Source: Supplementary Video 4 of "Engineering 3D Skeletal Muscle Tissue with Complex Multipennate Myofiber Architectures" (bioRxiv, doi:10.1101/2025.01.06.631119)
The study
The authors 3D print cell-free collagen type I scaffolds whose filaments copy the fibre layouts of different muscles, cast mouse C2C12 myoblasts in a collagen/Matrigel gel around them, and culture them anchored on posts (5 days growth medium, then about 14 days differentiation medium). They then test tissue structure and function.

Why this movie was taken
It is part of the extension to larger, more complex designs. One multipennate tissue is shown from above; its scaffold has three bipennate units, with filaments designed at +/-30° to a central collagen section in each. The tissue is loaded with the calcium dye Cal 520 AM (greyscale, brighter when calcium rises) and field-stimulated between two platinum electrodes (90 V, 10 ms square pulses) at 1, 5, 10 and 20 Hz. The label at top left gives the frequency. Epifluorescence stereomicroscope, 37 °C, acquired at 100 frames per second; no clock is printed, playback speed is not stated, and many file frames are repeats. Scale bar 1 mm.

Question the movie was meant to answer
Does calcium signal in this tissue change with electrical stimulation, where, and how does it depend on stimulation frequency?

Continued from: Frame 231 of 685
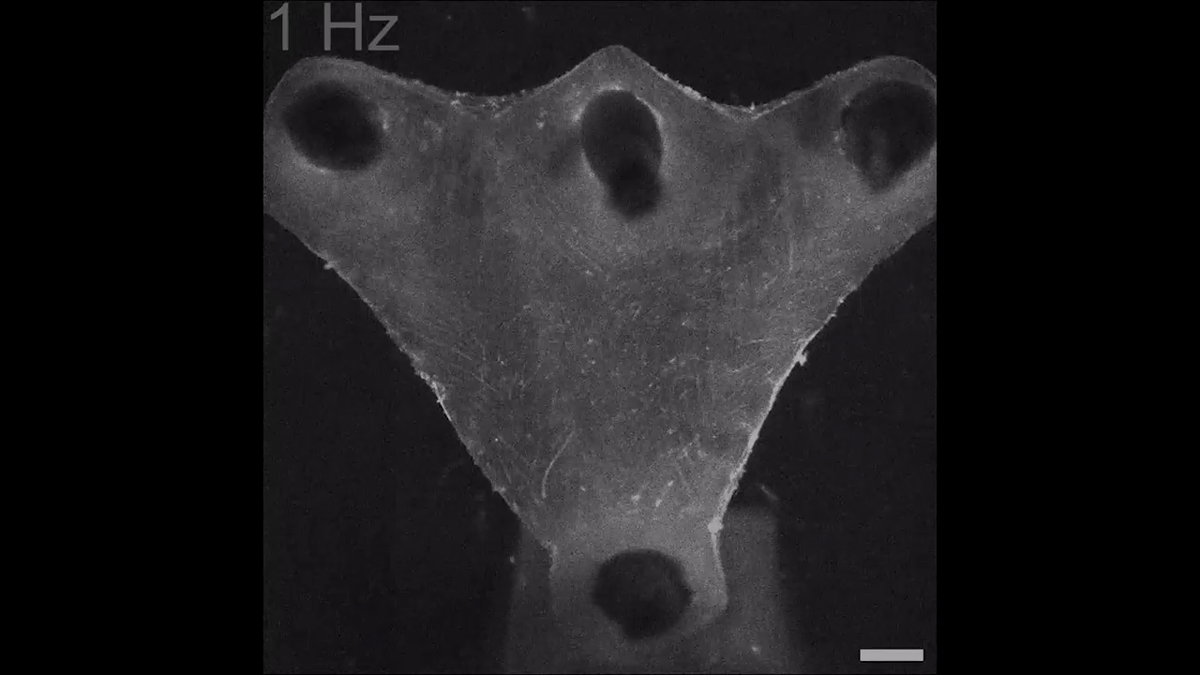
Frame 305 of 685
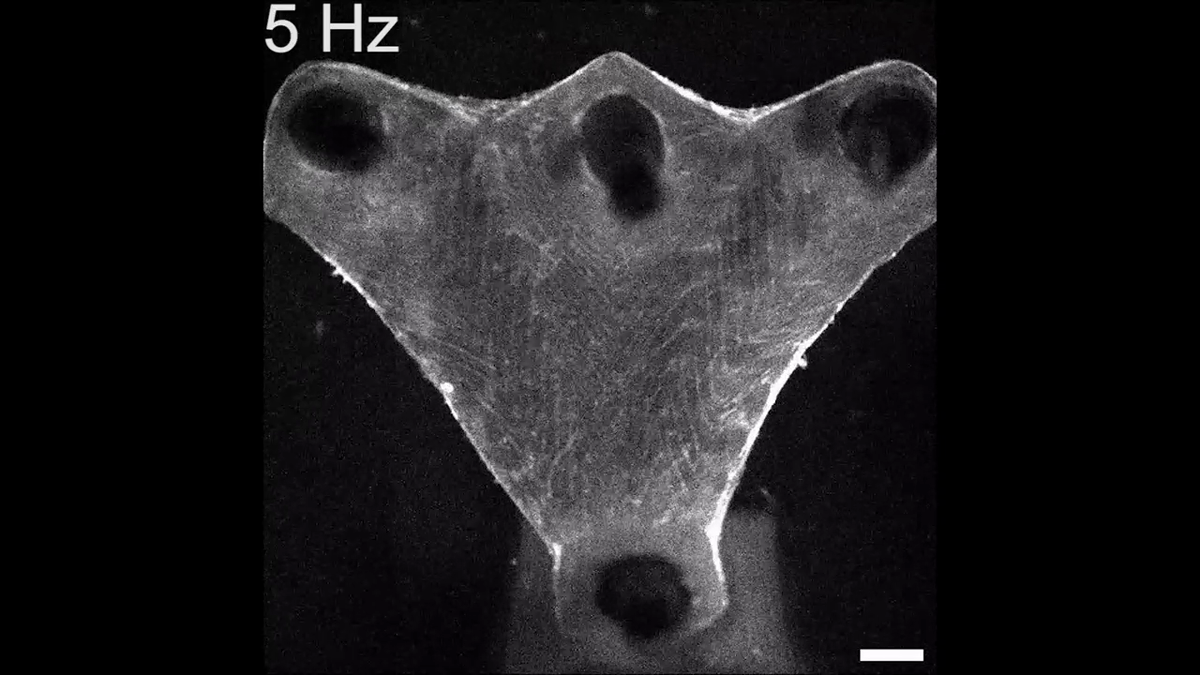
The tissue is now paced at 5 Hz, and its myotubes answer with a discrete shared calcium transient about every 6.3 file frames, or 0.21 s if playback is real time. Eleven such responses occur by this point, so the tissue appears to follow every pulse. Chevrons of steep and oblique fibres and the region beneath the upper central post rise abruptly, then fade almost completely before the next response; by now they have partly faded from the latest one. SERCA therefore clears most of each load within 200 ms, so the transients stay separate. Pacing is already under way when the clip fades in, so its resting level is not shown.

Contraction follows too: the margin tag moves out by roughly 25 to 30 µm and back with each transient, while the posts stay still. Scattered solo firing gives way to shared beats, suggesting that rapid pacing overrides spontaneous rhythms.

The margin opposite the brightest one sits about 0.1 mm further inward than in the 1 Hz clip, so the sheet has crept or been re-tensioned between recordings. Altered contrast prevents comparing resting calcium or peak strength with 1 Hz.

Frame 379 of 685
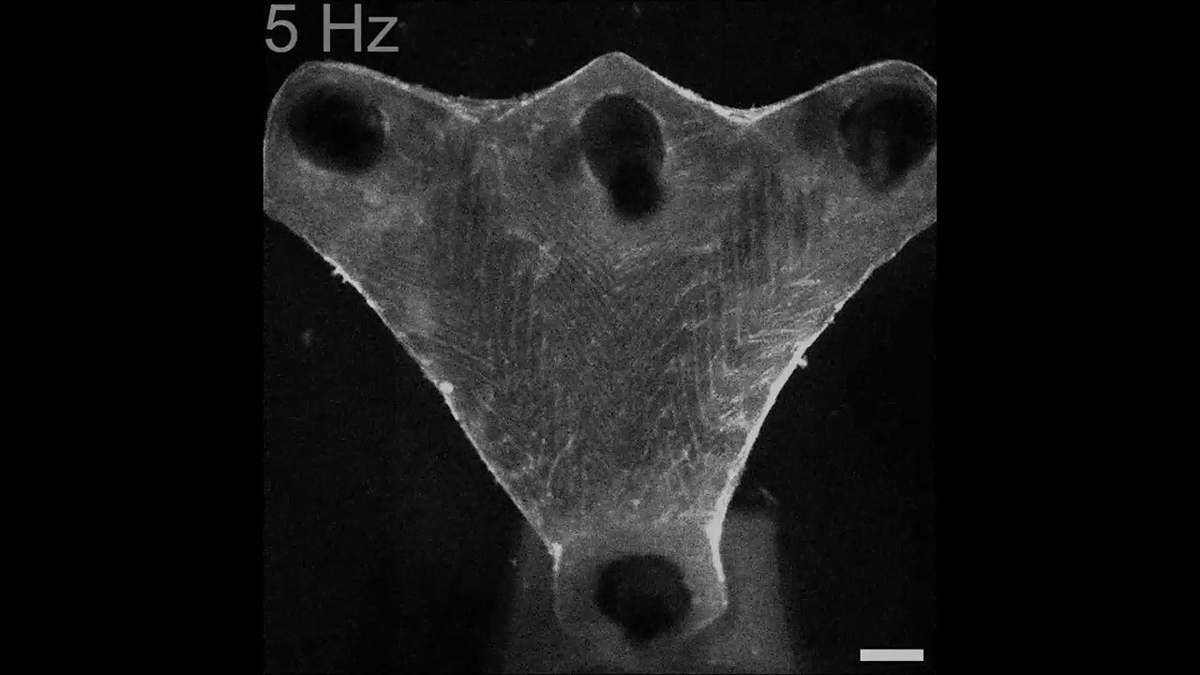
The tissue keeps following 5 Hz pacing: another eleven shared calcium transients pass, still about 6.3 file frames apart, on both flanks and beneath the upper central post together. Their peaks and troughs stay nearly level throughout the clip, so release neither builds up nor runs down. Chevrons almost vanish at each trough, which means that SERCA still lowers calcium close to its starting level within 200 ms, with little residue carried into the next beat.

About twenty-two responses at this even spacing make one-to-one capture at 5 Hz very likely. The long fibre near the lower post now rises with its neighbours, so the field has replaced its solo rhythm. Oblique fibres beside the brightest margin again show the largest swing.

The margin tag swings out by roughly 25 to 30 µm and returns with every beat, so the tissue still relaxes between contractions: these are separate twitches rather than tetanus. The final dimming includes the label, so it is an editing fade; fibres remain distinct within it.

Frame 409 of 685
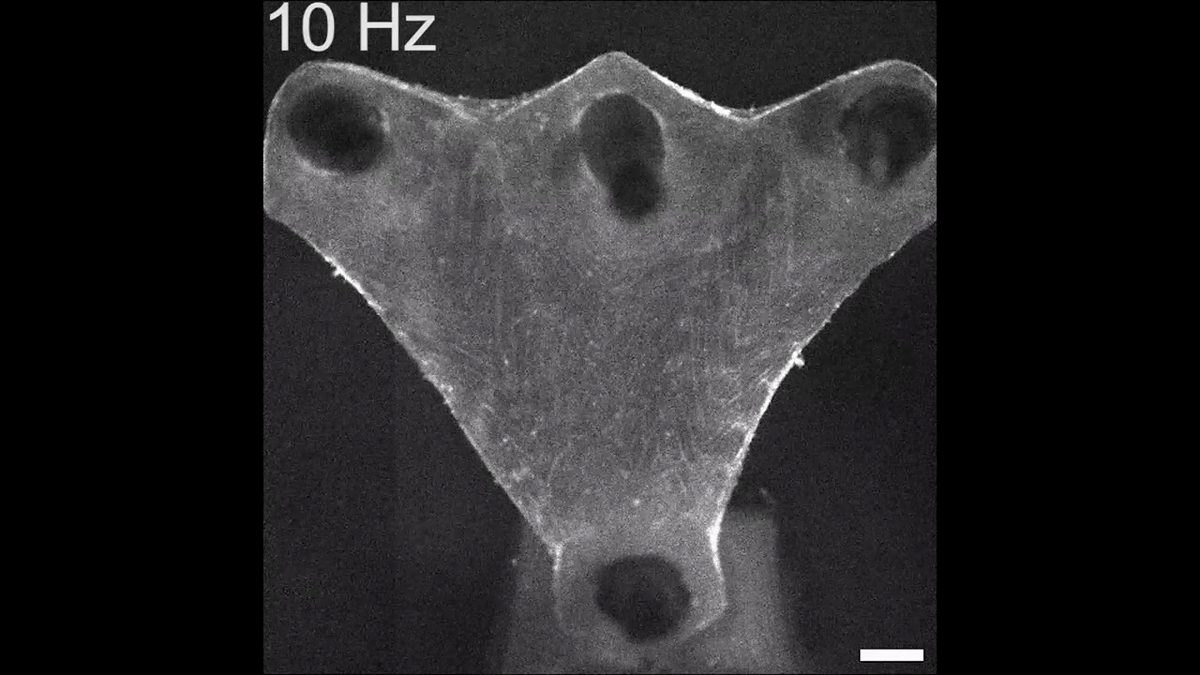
The tissue enters the 10 Hz clip without a clear shared calcium response, and its myotubes instead show weak, individual activity. One long, steep myotube on the brightest-margin flank is lit early, fades in part, brightens again with some parallel neighbours, then sinks back by the current frame, while most others stay dim. Chevrons beneath the upper central post are only faintly visible midway and never reach the tissue-wide strength seen at 1 or 5 Hz.

This resembles the staggered firing before the first shared rise at 1 Hz, so pulses have probably not begun; after the steady following at 5 Hz, failed capture seems less likely. A fused plateau is unlikely too, because fibres barely stand out, no fast ripple shows and the margins stay at rest. The oblique patch beside the brightest margin, which flashed rhythmically between 1 Hz pulses, is silent here, so that spontaneous activity has faded or is suppressed after repeated stimulation.

The overall brightening includes the label, so it is a fade-in, and the raised background prevents comparing resting calcium with 5 Hz.

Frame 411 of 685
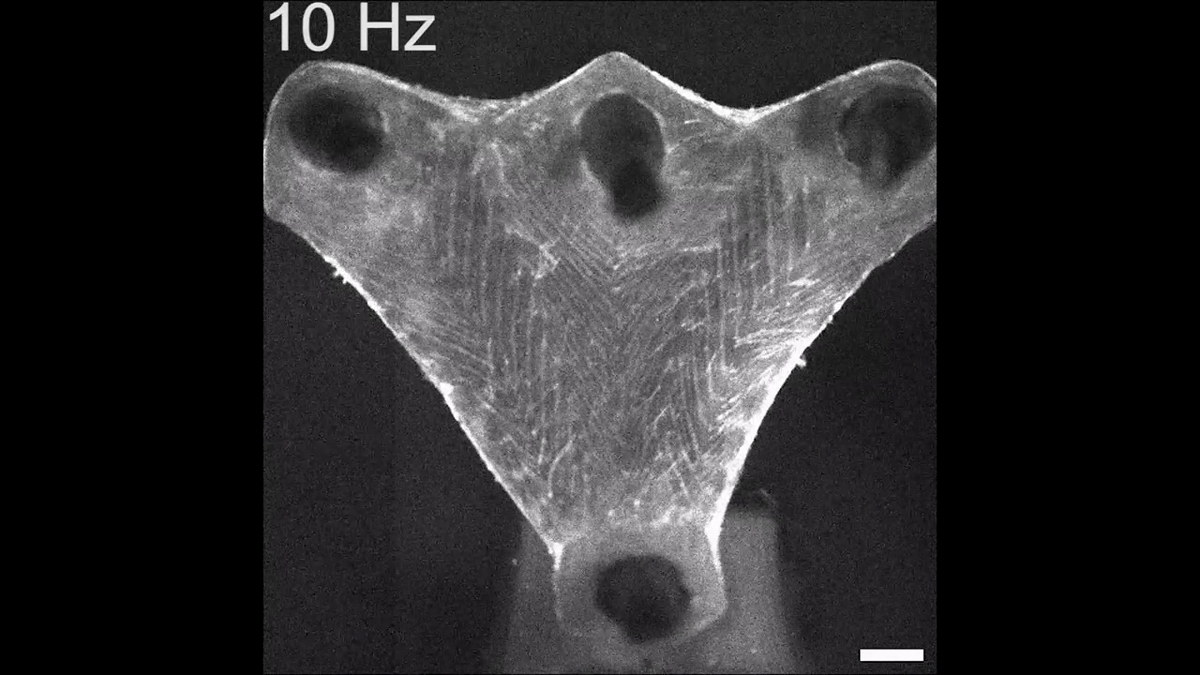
The tissue now releases calcium as a whole under the 10 Hz label, so its myotubes were excitable all along. Within two file frames, Cal 520 brightens on both flanks, beneath the upper central post and along the free margins, and the chevrons return, again strongest in oblique fibres along the brightest-margin flank. Such an abrupt, shared start fits the first captured field pulse, with Cav1.1-RyR1 coupling emptying stores that had been resting. This favours my earlier guess that pulses had not begun and counts against incomplete recovery as the reason for the quiet.

One rise does not show that the tissue follows 10 Hz. If playback is real time, pulses come every three file frames, less than the roughly five most fibres needed to clear calcium at 1 Hz, so successive transients should probably overlap.

The tag on the brightest margin shifts outward by about 30 µm with the posts still, more than in a 1 Hz twitch. This is contraction beginning with the first calcium release.

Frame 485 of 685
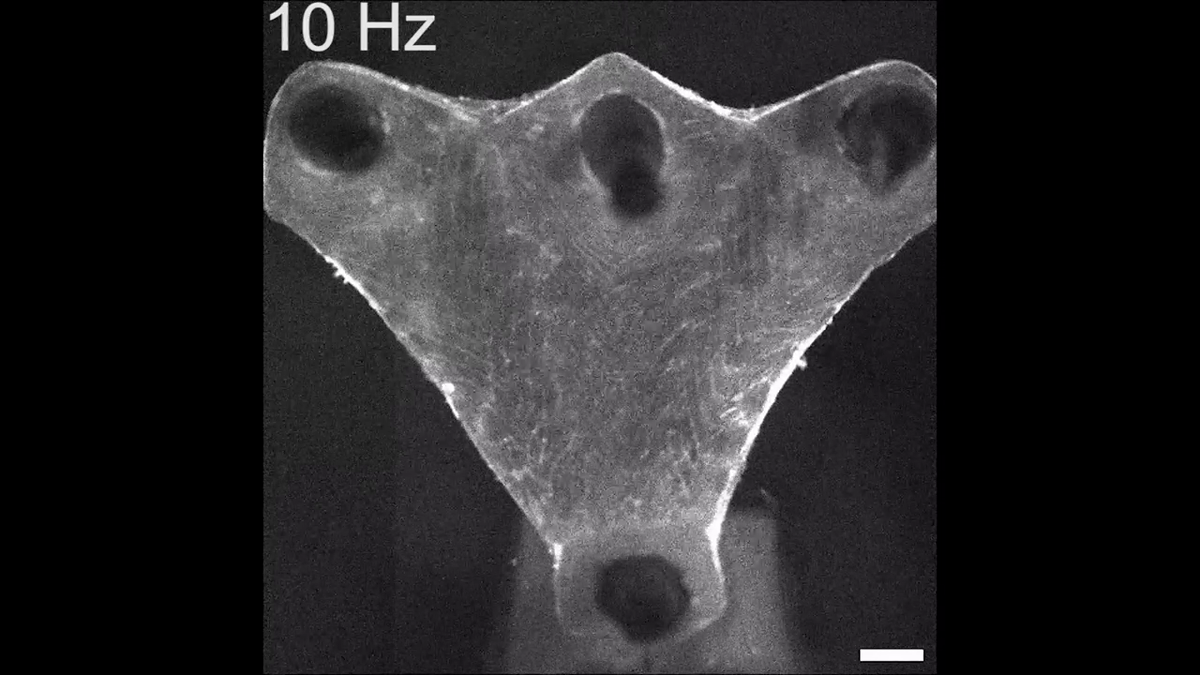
Under 10 Hz stimulation the myotubes first hold a nearly fused calcium plateau, then let it break into a deepening ripple. For about 30 file frames Cal 520 keeps the chevrons bright with only shallow dips. After that, calcium dips further between releases; the current frame is one such trough, with chevrons faint beneath the upper central post, and it had been bright two file frames earlier. Within the observed ripple, samples climb over two steps and then drop, the reverse of the fast-rise, slow-decay beats at 5 Hz. That is what beats about three file frames long would look like when every second frame is sampled, so many myotubes probably follow 10 Hz pulse for pulse.

Peaks also shrink, most on the flank opposite the brightest margin and in the lower centre. Stores, RyR1 or sodium channels may be tiring there, or some fibres missing pulses.

Force summates: the margin tag moves out to about 60 µm within 20 file frames, roughly three times a 1 Hz twitch, and the opposite margin moves in by about 20 µm. The pull stays up between pulses, then eases as the ripple deepens, as expected of an unfused tetanus.

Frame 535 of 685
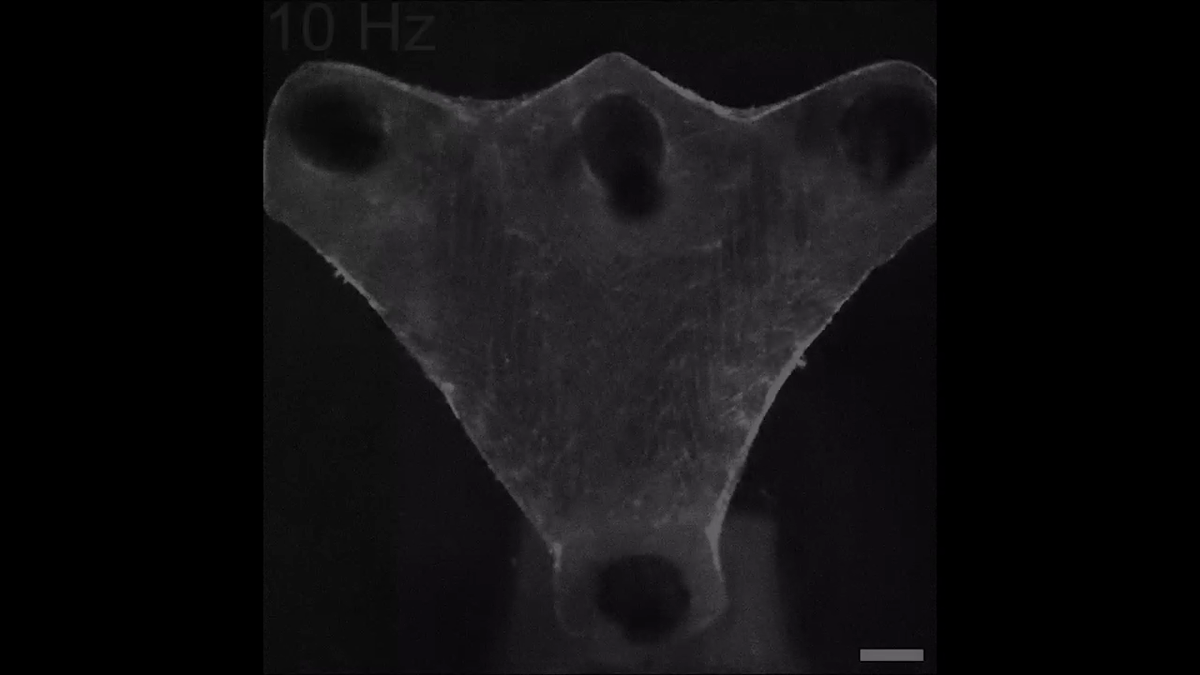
The myotubes go on rippling under 10 Hz pacing, their shared calcium signal rising and falling throughout this interval. Chevrons beneath the upper central post fade at each trough and return within a few file frames, so stores and channels still support repeated release. If playback is real time, pulses come every three file frames, and the shape and drift of the ripple fit one release per pulse, though every-second-pulse following cannot be strictly excluded at this sampling.

Regions now differ sharply. In the centre calcium falls back to its pre-pulse level at each trough, so SERCA and cytosolic buffers clear it within about 100 ms. Oblique fibres beside the brightest margin keep roughly half of their early rise even at troughs, so they clear incompletely. The opposite flank and lower centre respond at less than half their early strength, which suggests tiring or missed pulses there.

The margin tag stays about 35 to 45 µm out and ripples with the calcium, so the contraction is sustained but only partly fused. The final darkening includes the label, so it is an editing fade.

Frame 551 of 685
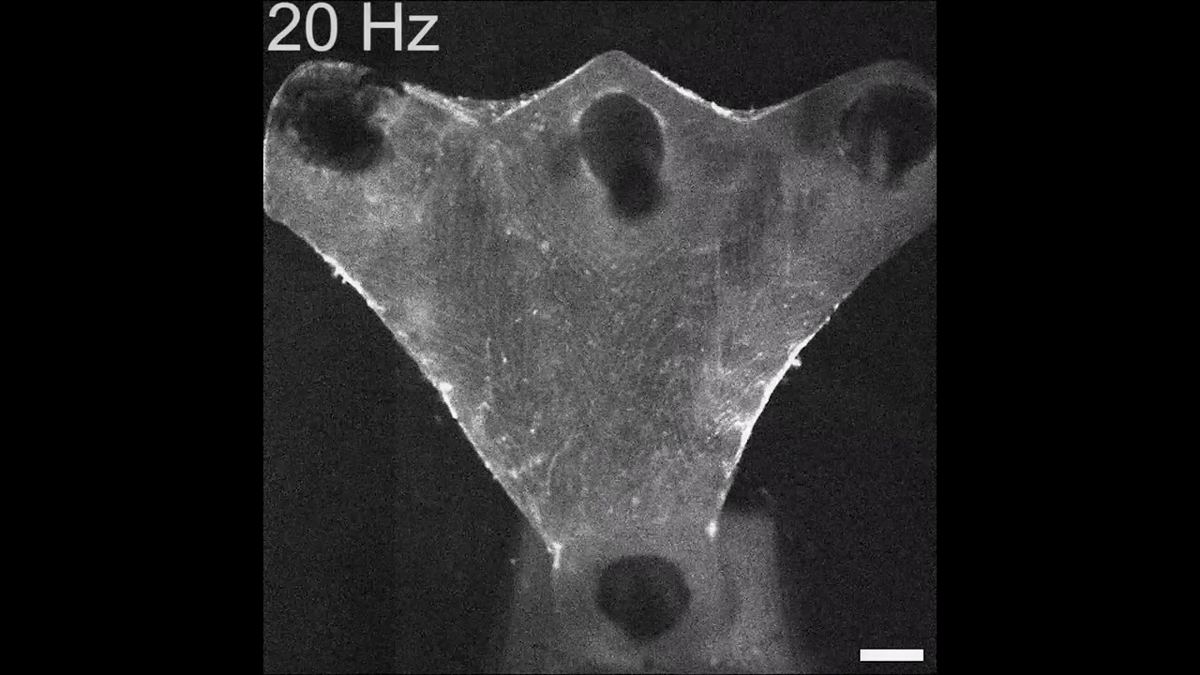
The tissue begins the 20 Hz clip in staggered firing, with no clear shared calcium rise yet. On the brightest-margin flank, steep myotubes take turns lighting over a few file frames, one fading in the current frame. The long fibre near the lower post is visible but steady, and the oblique patch that pulsed between 1 Hz beats stays quiet. Chevrons beneath the upper central post and oblique fibres on the opposite flank show faintly but never at full strength. The 10 Hz clip also opened quietly before its abrupt response, and the margins are at rest, so pulses have probably not started. The fade-in and grainier contrast prevent comparing resting calcium.

The tissue also seems altered between clips: its rim at one upper corner post is ragged and notched, and the bright collar along one side of the lower post is missing. Tension from repeated contraction may have partly torn these anchorages, though debris, a gas bubble from the electrodes or a focus change could contribute. The sheet has not let go, since its margins lie within about 40 µm of where they rested before the 10 Hz pulses. No tearing is seen happening.

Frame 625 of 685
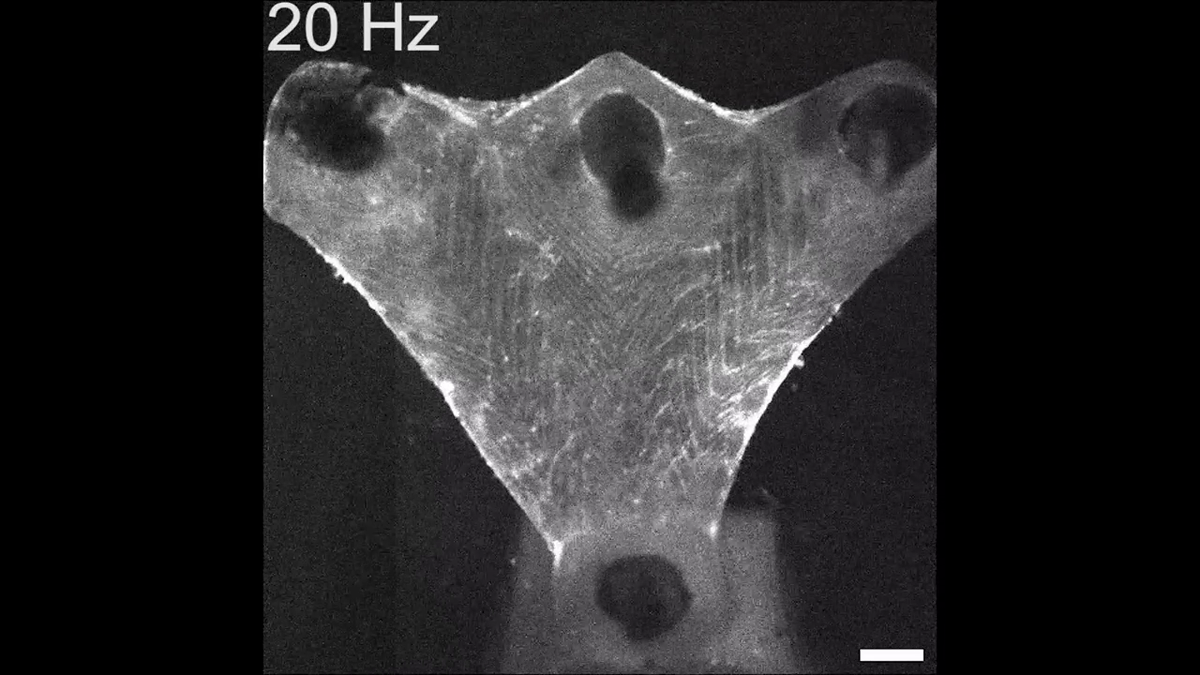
The tissue responds as a whole to 20 Hz stimulation and holds its calcium up in a declining plateau. A steep myotube on the brightest-margin flank fires alone first; then, within two file frames, both flanks and the chevrons beneath the upper central post light together, peaking a few frames later. This abrupt, late onset supports the idea that pulses had not begun at the quiet start.

Unlike at 10 Hz, calcium never falls back between pulses. Only a faint ripple rides on the plateau, a small fraction of its height, so with pulses 50 ms apart SERCA cannot clear one load before the next and the transients fuse. The plateau sinks gradually over about 50 file frames while staying above the pre-pulse level. Stores, RyR1 or sodium channels may tire, or some myotubes miss pulses; the centre, lower centre and opposite flank lose more than the steep and oblique fibres near the brightest margin.

The tissue contracts tetanically. The margin tag moves out by nearly 40 µm in about ten file frames and stays there, and the opposite margin keeps creeping inward to about 25 µm, so tension persists although calcium declines.

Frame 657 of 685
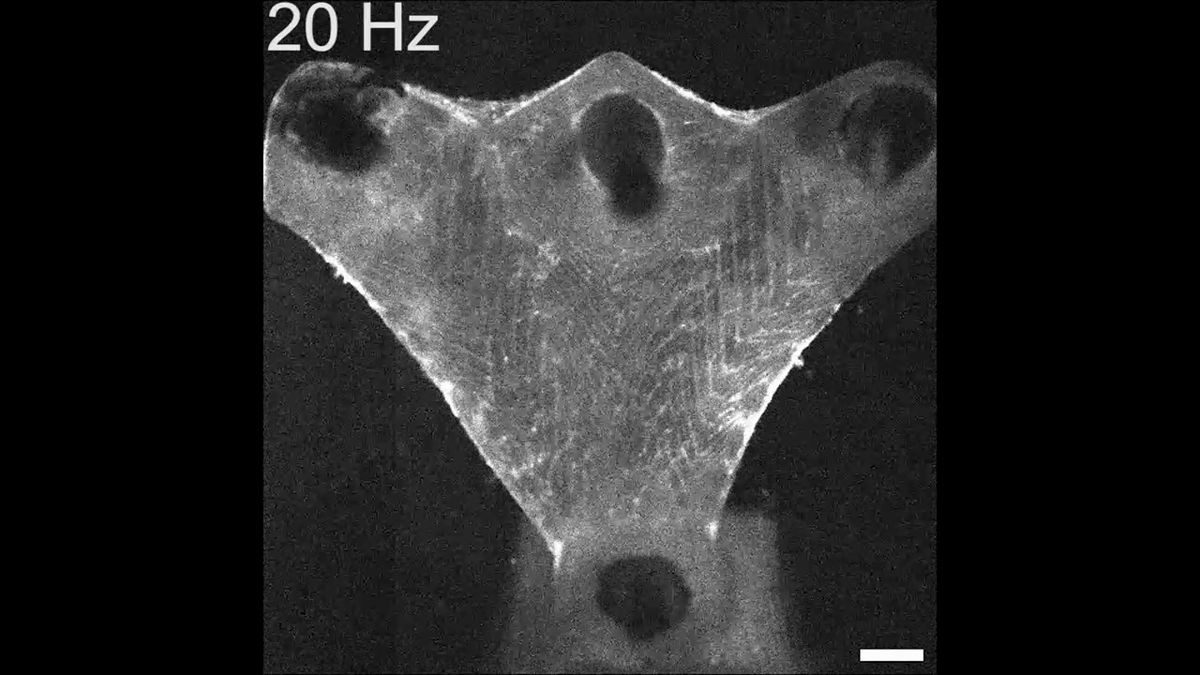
The myotubes hold their fused 20 Hz calcium plateau for the whole of this interval, with almost no further loss. Chevrons beneath the upper central post and steep fibres on the brightest-margin flank stay lit at a little over half of their early peak contrast, well above the pre-pulse level, with only slight flicker. If playback is real time, the sampled moments fall at different points between pulses, so this steadiness supports fusion over a large ripple, as SERCA has too little time to clear each load. The earlier fall has levelled off, as if release per pulse and reuptake have reached a new balance.

The long fibre near the lower post is now dim, having lost its rise steadily over the clip, so it is among the myotubes that tire most. Oblique fibres beside the brightest margin keep more of theirs. In the last frame the centre looks fainter mainly because image grain is coarser; its signal has not dropped.

The margin tag remains about 35 µm outward and the opposite margin remains drawn in, so tetanic contraction is maintained.

